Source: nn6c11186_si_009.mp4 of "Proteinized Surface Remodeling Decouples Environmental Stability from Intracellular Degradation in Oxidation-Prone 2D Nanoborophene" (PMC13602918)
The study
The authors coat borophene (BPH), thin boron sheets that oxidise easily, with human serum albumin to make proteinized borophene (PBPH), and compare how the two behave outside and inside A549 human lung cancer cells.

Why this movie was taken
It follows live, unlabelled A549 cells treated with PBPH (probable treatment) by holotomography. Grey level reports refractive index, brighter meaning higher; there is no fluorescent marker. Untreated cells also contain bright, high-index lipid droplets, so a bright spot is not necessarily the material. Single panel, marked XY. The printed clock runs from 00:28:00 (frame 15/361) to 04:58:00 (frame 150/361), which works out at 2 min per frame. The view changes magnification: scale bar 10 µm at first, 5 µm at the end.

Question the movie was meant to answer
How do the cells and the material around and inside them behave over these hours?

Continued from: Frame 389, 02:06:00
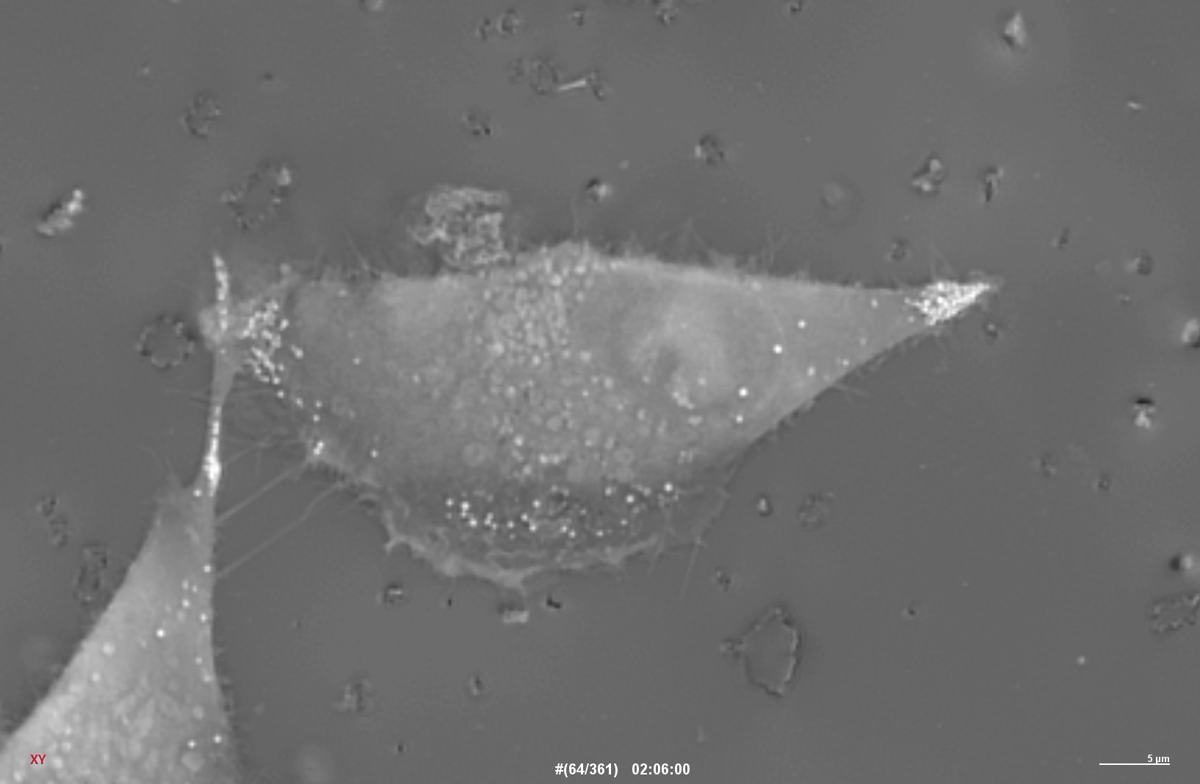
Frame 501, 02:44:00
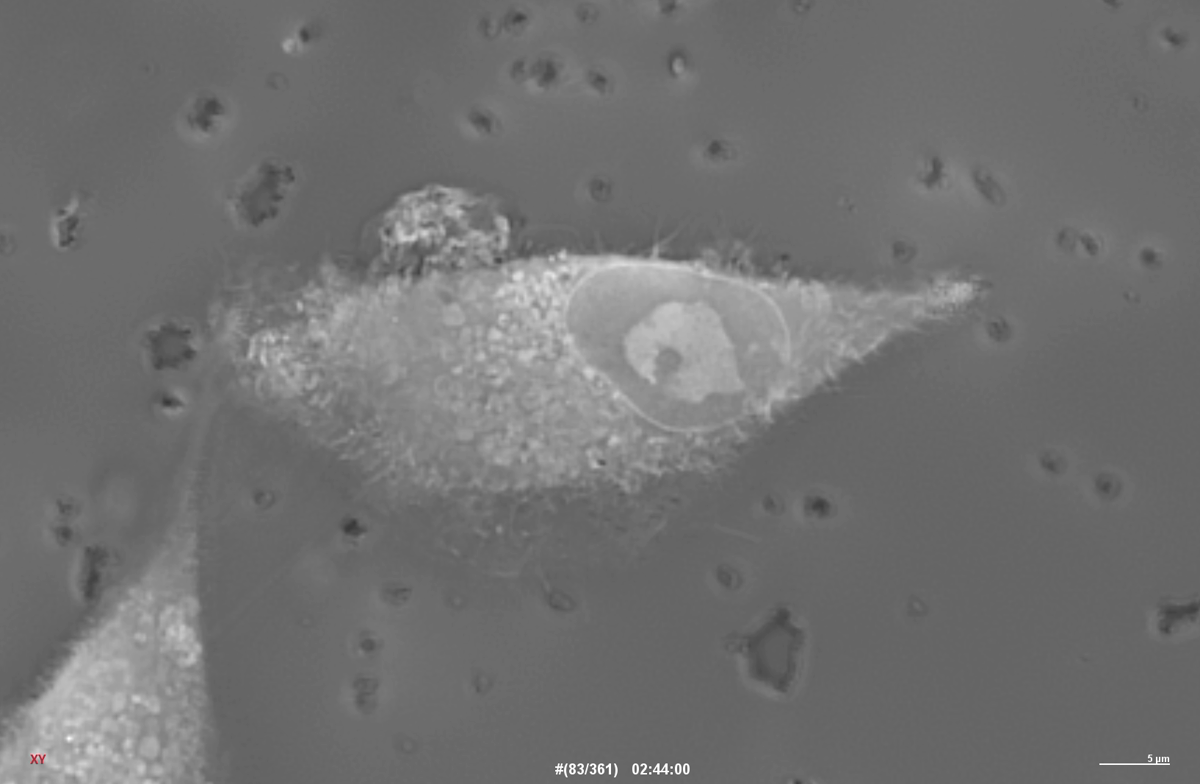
The upper cell holds the lamella it pushed out rather than extending it much further, and its leading edge settles. At 138 minutes, in a similar focal plane to 126, the thick folded rim is thinner and smoother while the granule band lies closer to it, so ruffling has probably subsided and vesicle-bearing cytoplasm is filling the sheet. The lower cell's shoulder smooths into a taper as granules gather at the neck base, probably through cytoplasm flow or transport. Its process still meets the neighbour at 144 minutes, and the retraction fibres persist through 156.

By 164 minutes the focus is higher, so the fading lamella, process and granules are not evidence of retraction or clearance. This level reveals microvillus-like projections and an intact nucleus with a large nucleolus containing a low-index cavity, with no overt sign of death.

The edge deposit looks wider in these higher planes and narrower near the substrate, so it flares upward. Even in the low plane at 142 to 144 minutes it stays much larger than at the start, so its earlier growth was not just a focal effect. It remains outside the cell body, without visible engulfment.

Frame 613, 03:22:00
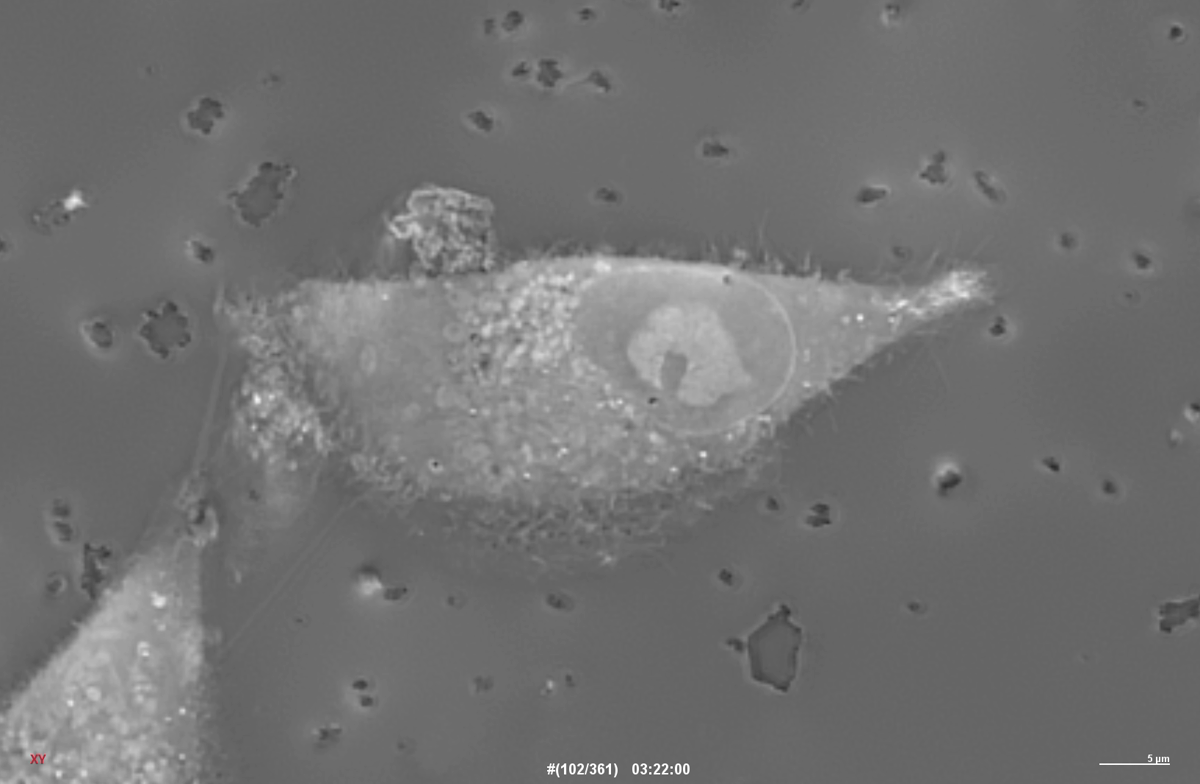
The upper cell's blunt end is dividing into a main body and a granule-rich lobe, while its opposite tip stays put. The lobe shifts toward the neighbour by 170 to 176 minutes; by 182 a dark, spike-fringed cleft separates it from the thick cytoplasm, and it persists through several focal shifts. Probably actomyosin pulls the main margin back while adhesions hold the lobe. From about 174 minutes a faint, thin sheet trails from the lobe, and by 200 its free end lies beside the lower cell. The lobe's ownership is thus uncertain: it may instead be the lower cell's process tip. That process shows only as pale strands here, but the plane lies above the level where its granules were last bright, so loss of the link is not established.

Vesicles crowd beside the upper cell's nucleus, leaving smoother cytoplasm toward the blunt end, perhaps through dynein-driven transport, though focus contributes. A few low-index specks appear over this cell; they could be vacuoles, internalised material or clumps on its surface. The deposit, undercut along one side, remains outside. The nucleolar cavity now opens as a notch, probably a different slice, and the nucleus stays intact.

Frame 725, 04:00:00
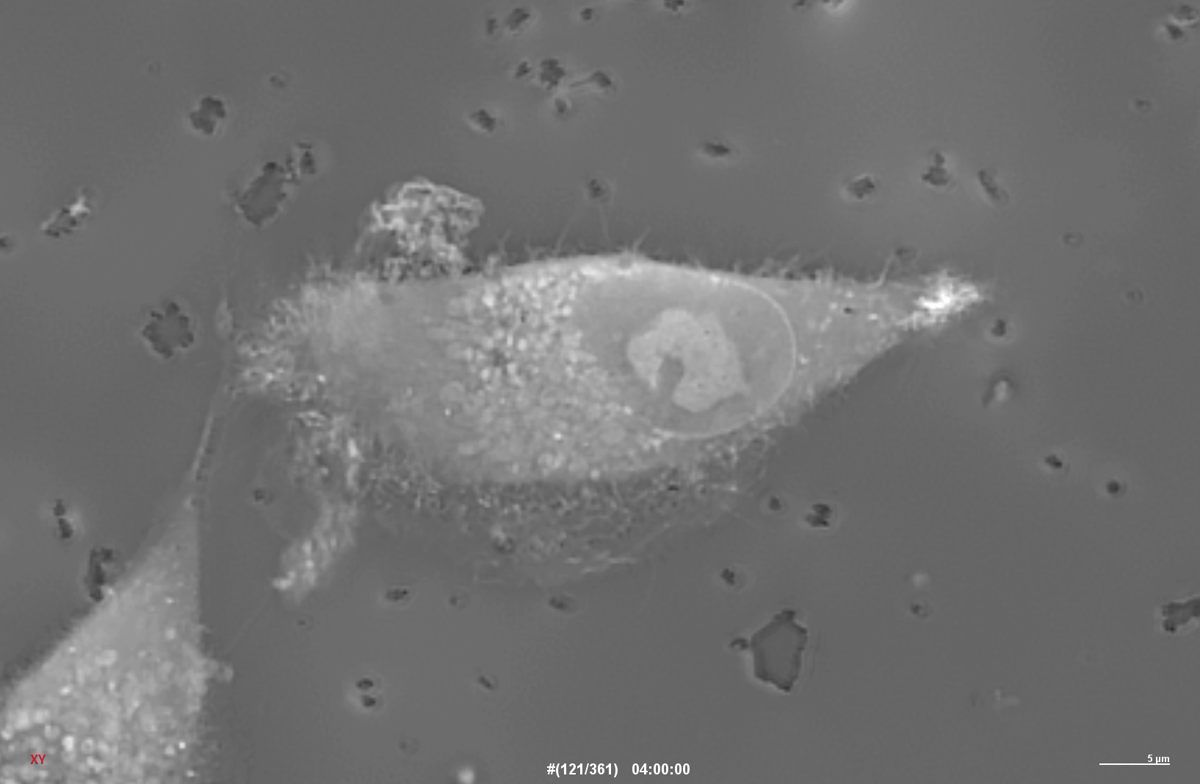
The upper cell's side lobe is drawing out into a finger, while the neighbour still reaches the blunt end with a thin, granule-filled process. At 208 minutes the end of the faint tail below the lobe lies against the lower cell's margin; it swings about 5 µm away by 214, returns about 3 µm by 218, and settles well clear by 228 as the tail thickens. By 240 the lobe has thinned to a ragged strip while granules fill the finger, probably because actomyosin tension drains cytoplasm into it or the cell body.

At 234 minutes the plane drops with the clock held: the lobe disappears, so it stands above the substrate, and the lower cell's process appears with granules nearly in single file. Its thin, pale look at 240 is therefore largely a matter of depth. Finger and process run separately, so the lobe more likely belongs to the upper cell.

Vesicles beside the upper nucleus now form a rosette around a small low-index spot, which fits dynein-driven gathering near the centrosome, unseen here. The lamella persists and its rim still ruffles intermittently. The deposit narrows at its base and leans toward the blunt end, perhaps pulled by cortical flow. It remains outside, and the nucleus stays intact.

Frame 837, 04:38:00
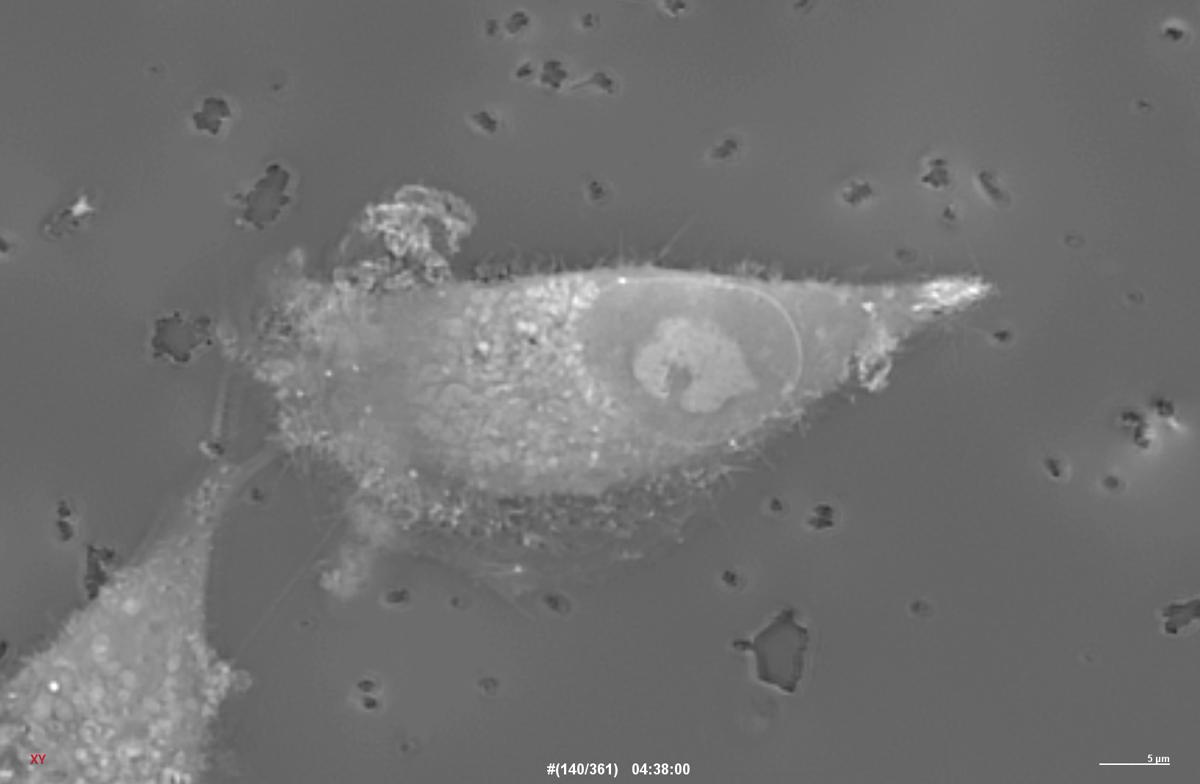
The lower cell thickens its process and forks it onto its neighbour. The process never fully withdrew: at 252 minutes a plane near the substrate shows it packed with granules and touching the upper cell's blunt end. Between about 246 and 264 minutes a smooth arm widens from it to the blunt end, leaving a small window between arm and older strand, probably by actin-driven spreading with cytoplasm flowing in behind. In planes of similar depth the neck is thicker at 278 than at 240 minutes, so focus alone is unlikely to explain it.

The upper cell's finger swings: its free end shifts about 3 µm sideways, away from the lower cell, while granular, spiky margin refills the area of the lobe. Near its narrow tip a frilly bump at 260 minutes becomes a folded outgrowth several micrometres long by 262 to 268, most likely a new ruffle. It resembles the edge deposit, so that may itself be folded membrane rather than captured borophene.

A flat clump beside the process tip gains a smaller one at its rim by 258 minutes, then turns between 268 and 278 until the small one faces the process, while other settled clumps stay put; contacting fibres may be tugging it. Uptake is not shown, and the nucleus stays intact.

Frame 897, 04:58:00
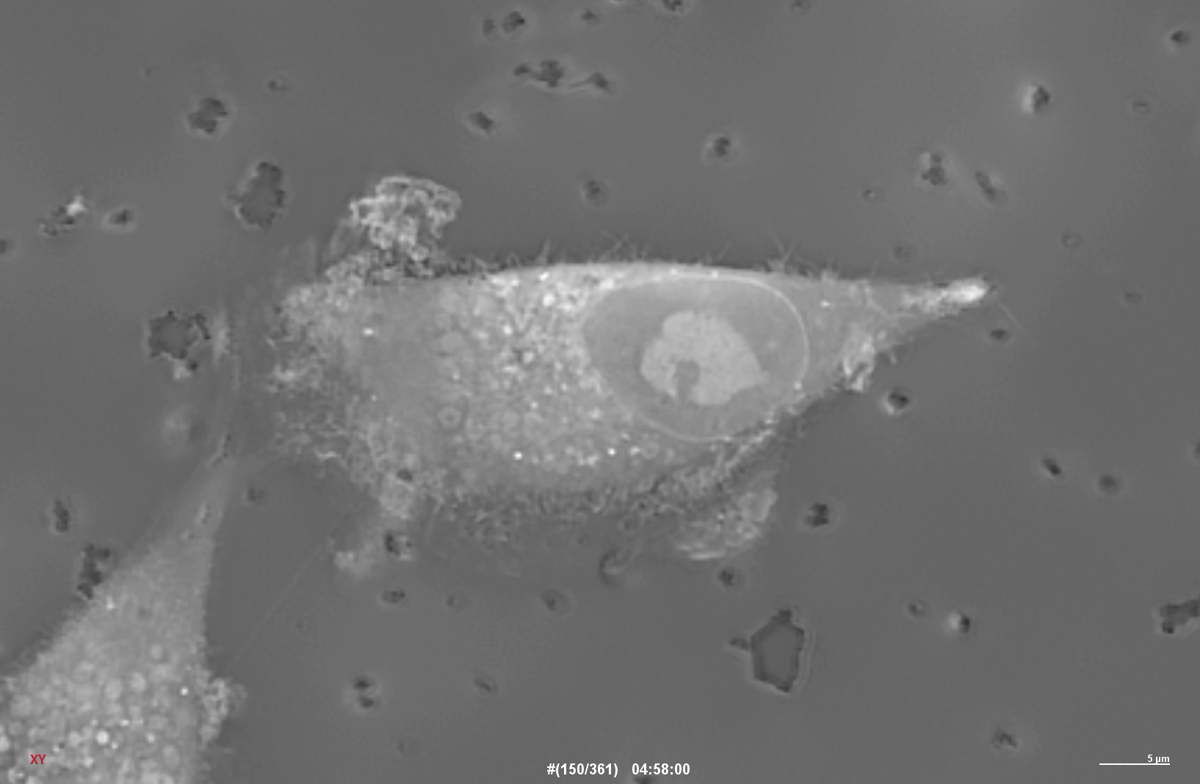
The upper cell pushes out a new ruffle from its lower margin beside the nucleus: a small bump at 290 minutes becomes a folded flap about 7 µm wide by 294 and persists at 298. Rapid branched-actin assembly probably drives it. The fold near the narrow tip meanwhile flattens toward the margin, so protrusion shifts along the edge without net migration.

At 282 to 286 minutes, in a high plane where the settled clumps blur, the edge deposit and finger become bold, bright granules fill the finger's end, and a blunt lobe stands out at the upper corner of the blunt end. The change begins with the clock held at 282, so all three already rise above the substrate. At 292 to 296 minutes, a low plane shows granules nearly in single file along the lower cell's process, which ends in a bright bulb beside a settled clump. A smooth arm and several threads still join it to the blunt end, so the contact persists.

Low-index clumps have appeared near both cells, two of them at the finger, while others have left, so some material remains mobile. It may be landing on the cell, but uptake is not shown. The nucleus stays intact.

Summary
Two A549 cells reshape for five hours without migrating: their far tips stay about 55 µm apart through 01:28, and the upper cell's narrow tip then stays almost fixed relative to settled clumps (01:28 to 04:58). Membrane protrusion, adhesion and actomyosin tension probably drive the changes, though none of these molecules is labelled.

The cells' contact is remodelled but never lost. They touch at the upper cell's lower corner at about 00:18, join broadly by 00:38, and partly peel apart at 01:30–01:46, leaving threads and contact near the process tip. The lower cell's process looks like a pale strand in high planes, yet planes near the substrate show it granule-filled and touching its neighbour at 02:24, 03:54 and 04:12. It thickens and forks onto the blunt end by 04:38, and an arm and threads still join the cells at 04:52–04:56.

The upper cell spreads a lamella at 01:36–02:06, draws a side lobe into a swinging finger around 03:22–04:00, and forms new ruffles from 04:20 to 04:58. Bright granules appear to clear and return, but they do so within single time points when the focal plane shifts (01:18), so depth explains much of this. Paler vesicles gather beside the upper nucleus later, probably by dynein-driven transport. That nucleus stays intact throughout.

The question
The movie answers partly. Cell behaviour is clear: both cells remain attached and active, with no overt death, as 00:28, 02:06, 03:22 and 04:58 show. The lower nucleus leaves view after the zoom, so later nuclear health rests on the upper cell.

Outside, most low-index clumps settle and stay put (the same polygonal clump at 01:06 and 04:58), while a few move, arrive or leave. The cells touch this material: a filopodium links two clumps at 00:04–00:10, and one clump moves about 1 µm to the cell edge before leaving it at 00:22. Another clump beside the lower cell's process tip turns at 04:28–04:38.

Uptake is not shown. Specks over the cell at 03:22 could lie on its surface, and index alone identifies neither borophene nor lipid. With no untreated or bare-borophene comparison, the movie cannot attribute any behaviour to the material.

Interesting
1. The upper cell's nucleolus holds a low-index cavity or notch, seen at 01:06, 03:22 and 04:58. It could be a nucleolar vacuole or an infolding, perhaps reflecting altered ribosome production. I am confident it persists, but not of its cause. Three-dimensional stacks, fibrillarin labelling and nascent-RNA labelling in treated and untreated cells would test this.

2. Bright granules remain concentrated in the upper cell's narrow tip and near the substrate, apart from the paler vesicles beside its nucleus. This suggests two organelle populations, perhaps lipid droplets and endolysosomes. The separation is fairly certain; identities are not. Lipid dye, LAMP1 labelling and boron mapping would identify them, and nocodazole would test whether microtubules keep them there.

3. The edge mass more than doubles in area during the first hour with no clump seen landing, then shifts roughly 3 µm toward the blunt end between 03:22 and 04:58, while most settled clumps stay fixed. Similar folds arise from the margin after 04:20, which favours folded membrane over captured aggregate. Growth and shift are moderately certain, since focus alters its shape. Membrane dye, labelled PBPH and actin imaging, with or without an actin inhibitor, would distinguish these.

